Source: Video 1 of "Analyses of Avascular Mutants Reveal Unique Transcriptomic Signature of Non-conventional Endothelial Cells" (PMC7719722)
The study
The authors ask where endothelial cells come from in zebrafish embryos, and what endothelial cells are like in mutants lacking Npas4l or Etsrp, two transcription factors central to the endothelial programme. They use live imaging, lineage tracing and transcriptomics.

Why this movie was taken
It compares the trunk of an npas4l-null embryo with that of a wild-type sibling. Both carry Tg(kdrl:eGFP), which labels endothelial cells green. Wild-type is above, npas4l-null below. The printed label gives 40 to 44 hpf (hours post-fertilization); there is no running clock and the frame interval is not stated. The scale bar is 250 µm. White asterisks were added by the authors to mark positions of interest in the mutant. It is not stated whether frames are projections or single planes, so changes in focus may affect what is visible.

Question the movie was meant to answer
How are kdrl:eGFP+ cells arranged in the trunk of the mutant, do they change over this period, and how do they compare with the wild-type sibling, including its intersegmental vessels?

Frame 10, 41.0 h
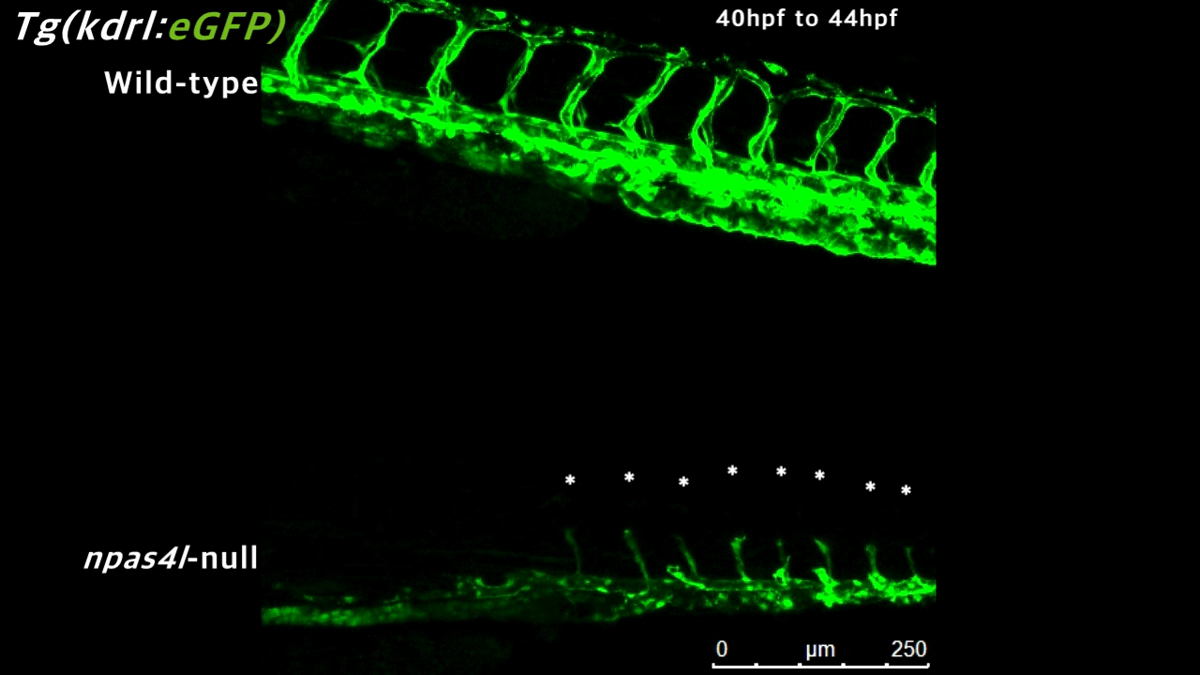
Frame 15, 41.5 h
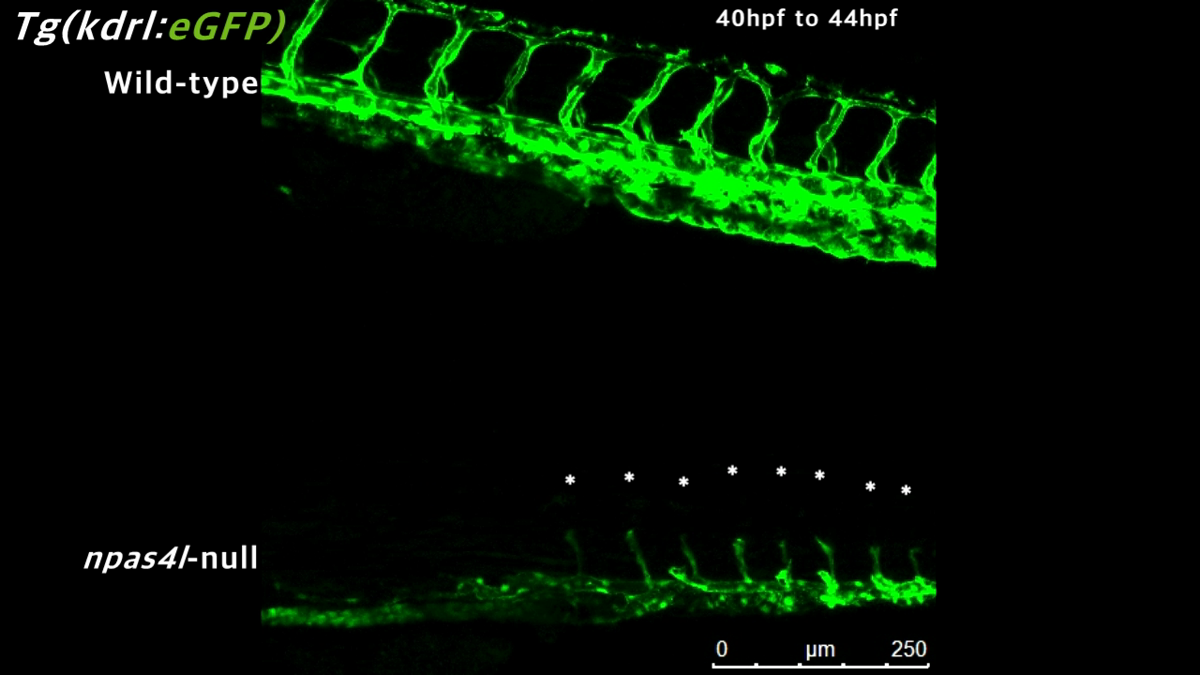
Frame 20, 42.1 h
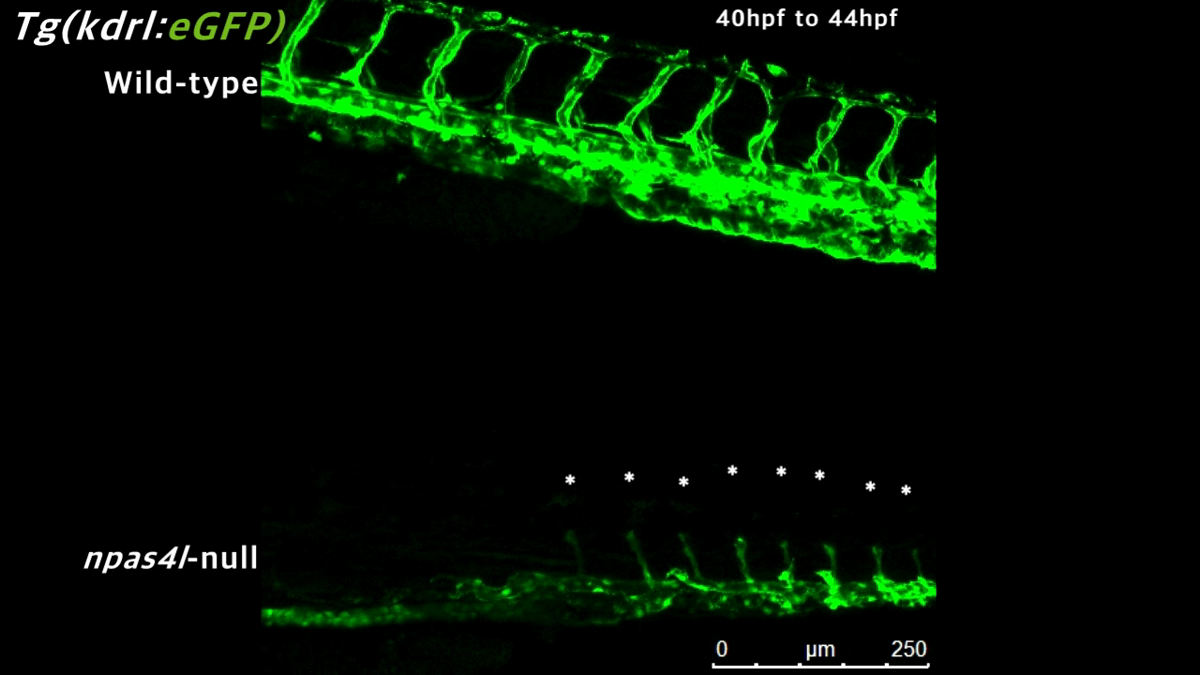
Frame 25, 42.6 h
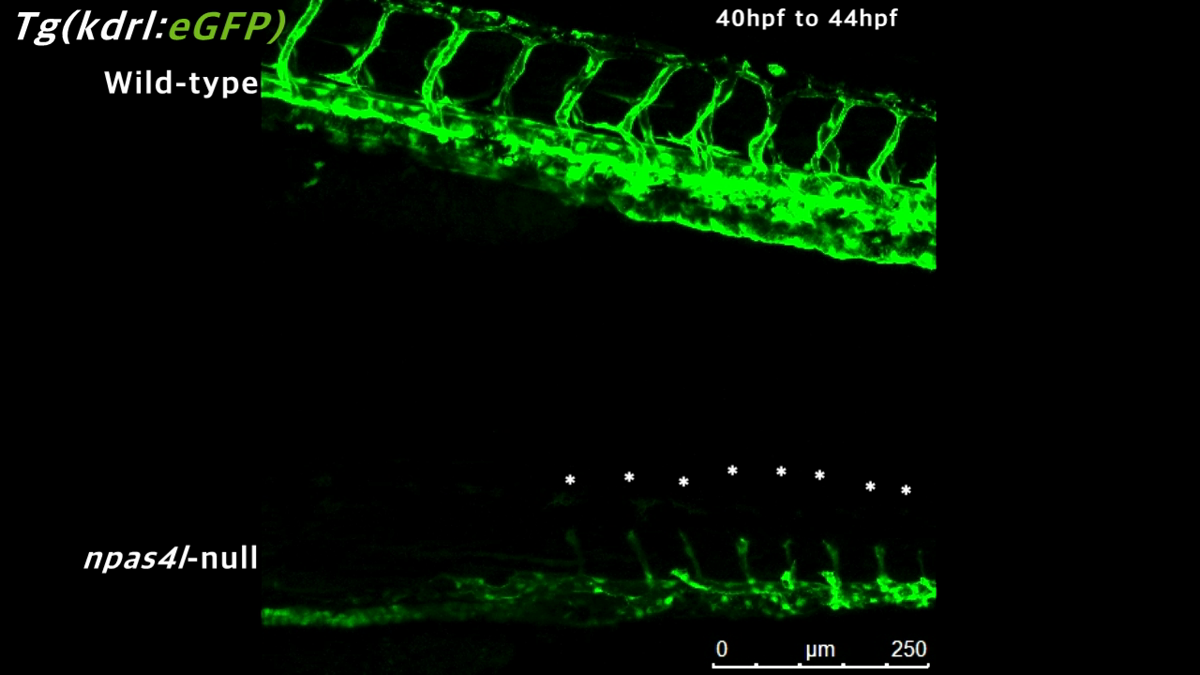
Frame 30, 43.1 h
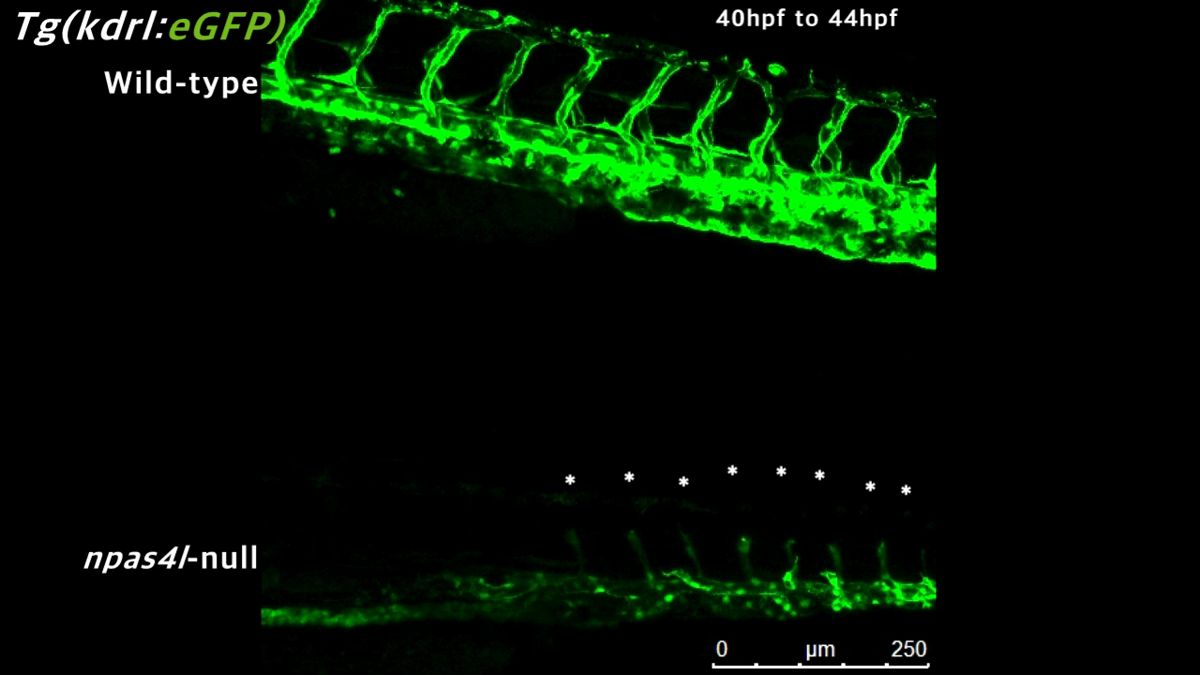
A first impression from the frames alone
Already connected intersegmental vessels build longitudinal links just above the aorta. Seen: the sixth vessel sends a headward spur from about 40.8 h. The seventh then sends processes headward and later tailward, and the tailward one reaches the eighth by about 43.1 h and persists. Frame 38 shows the seventh-to-eighth link at the same depth as the near-side intersegmental vessels, with the main axial vessels absent from view. Established: secondary sprouts usually either join intersegmental vessels or move to the horizontal myoseptum. A bright strand at the vessels' basal bends fits neither route cleanly. Inference: this could be a lateral anastomosis, or lymphatic or venous precursors travelling at an unusually ventral level. The notes report the growth but leave its route and identity unexplained.

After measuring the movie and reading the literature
Links are probably normal lymphatic-precursor strands, seen tilted
Thin strands really do grow between neighbouring trunk vessels in one normal fish embryo, but they look close to the aorta probably because the embryo is tilted, and they are best explained as the well-known chain of lymphatic precursor cells forming along the midline of the muscle.

Identity, lumen, depth and roll cannot be tested with this single-colour movie, so everything below about lymphatic precursors and tilt is inference.

What is seen is solid. In one wild-type embryo, 3 of 3 strands named by the first reader grow: headward from ISV6 from frames 7-8, headward from ISV7 from about frame 12, and tailward from ISV7 to reach ISV8 at frames 28-31. Nominal speed is about 35 um/h, and empty control bands stay dark. The strands peak separately from the aortic wall and survive in frame 38, where the axial vessels drop out. They are not aorta or overlap. Similar near-side strands fill most of 5 of 9 scored gaps, part of 2 and none of 2.

What needs correcting is "just above the aorta". The reader missed a dimmer, deeper set about 40 um more dorsal, in 4 of 10 gaps, which vanishes in frame 38. Near strands lie at or slightly below the headmost bends of near vessels. Deep strands lie level with the headmost point of deep vessels in 4 of 9 boxes; the other five were unclear, too sparse or retained only vessel feet. That bend is known to follow the muscle chevron, whose tip is at the horizontal myoseptum. One flank projecting low and the other high is what a rolled embryo would give. One deep, branched strand near ISV3 fits neither line. The better-aligned 48 hpf wild type in Figure 1D shows strands between vessel bends and clear of the aorta. The paper prints these without comment in the passages, Methods and supplement read; Figures 2-5 do not show them.

The simplest explanation is the normal parachordal lymphangioblast string. It forms about ten hours after 32-34 hpf and has been counted with kdrl:GFP (PMC10900589); it was complete at 48 hpf in all controls elsewhere (PMC3590145). Growth from connected vessels is also known: secondary sprouts form lumenised connections before parting, and lymphangioblasts can emerge from vessels that became veins (PMC6737902). The reader's lymphatic or venous precursor option is therefore favoured; the unusual ventral route is not.

Some strands could still be blood-vessel branches, like the protrusions after dll4 knockdown (PMC8205915). The other movie ends at 24 hpf and cannot help. A z-stack with flt4/prox1 and flt1 reporters would decide. As it stands, this is most likely ordinary, already described development.

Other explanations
Arterial or venous lateral branches joining ISVs (0.14): for, bright kdrl signal, contact with both ISVs, no identity marker; in dll4 morphants ISV protrusions, often flt1+, extend toward the HM (PMC8205915). Against, place and timing match PLs, and contact is also normal because secondary sprouts connect to ISVs and later disconnect (PMC6737902). Needs flt4/prox1/flt1 reporters; cannot be run.
Genuinely ventral route just above the aorta (0.04): for, near strands can lie up to 15 px below the bend. Against, deeper set 40 um higher, and Fig. 1D. Needs z-data; cannot be run.
Aortic wall, overlap, drift or splice artefact (0.02): against, registered tip growth, flat control bands, separate peak, survival in frame 38. Frame 38 itself is a depth change and must not be read as growth or loss.

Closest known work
Nearest: PMC10900589 (opened, passages): PL string forms about 10 h after 32-34 hpf; PLs counted in Tg(kdrl:GFP). Same place, time and reporter type; differs in lymphatic loss-of-function focus.
PMC6737902 (opened, passages): secondary sprouts form lumenised connections with ISVs whatever their fate; lymphangioblasts can later emerge from venous ISVs, credited there to Isogai 2003. Covers growth from already connected ISVs.
PMC3590145 (opened, passages): PLs at the HM complete in all 48 hpf controls; fli1 reporter, fixed stages.
PMC8205915 (opened, passages): secondary-sprout time-lapse, 55% of wild-type positions give PLs; dll4 morphant ISV protrusions give the main rival.
PMC9042226 (opened, passages): PLs settle at HM, later leave along arterial ISVs.
Isogai 2003 and Bussmann 2010 not opened. Left as new: nothing beyond growth timing in one embryo.

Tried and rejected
Whole-frame intensity only exposed frame 38. Tip traces contaminated by the aorta edge, the ISV8-9 trace (no growth despite a visible spur) and the noisy thr-20 deep tailward tip were not used. Near ISV feet reaching y 195 in frame 38 were dropped as roll evidence, since the edge there is hard to place. My earlier statement that the far set is matched along the trunk was narrowed to 4 of 10 gaps after a check. Mutant panel: no clear growing strand between mutant ISVs by eye; not measured. The final print of a check failed, so aortic roof (about 190) and dorsal vessel (about 106) levels are read from checks.

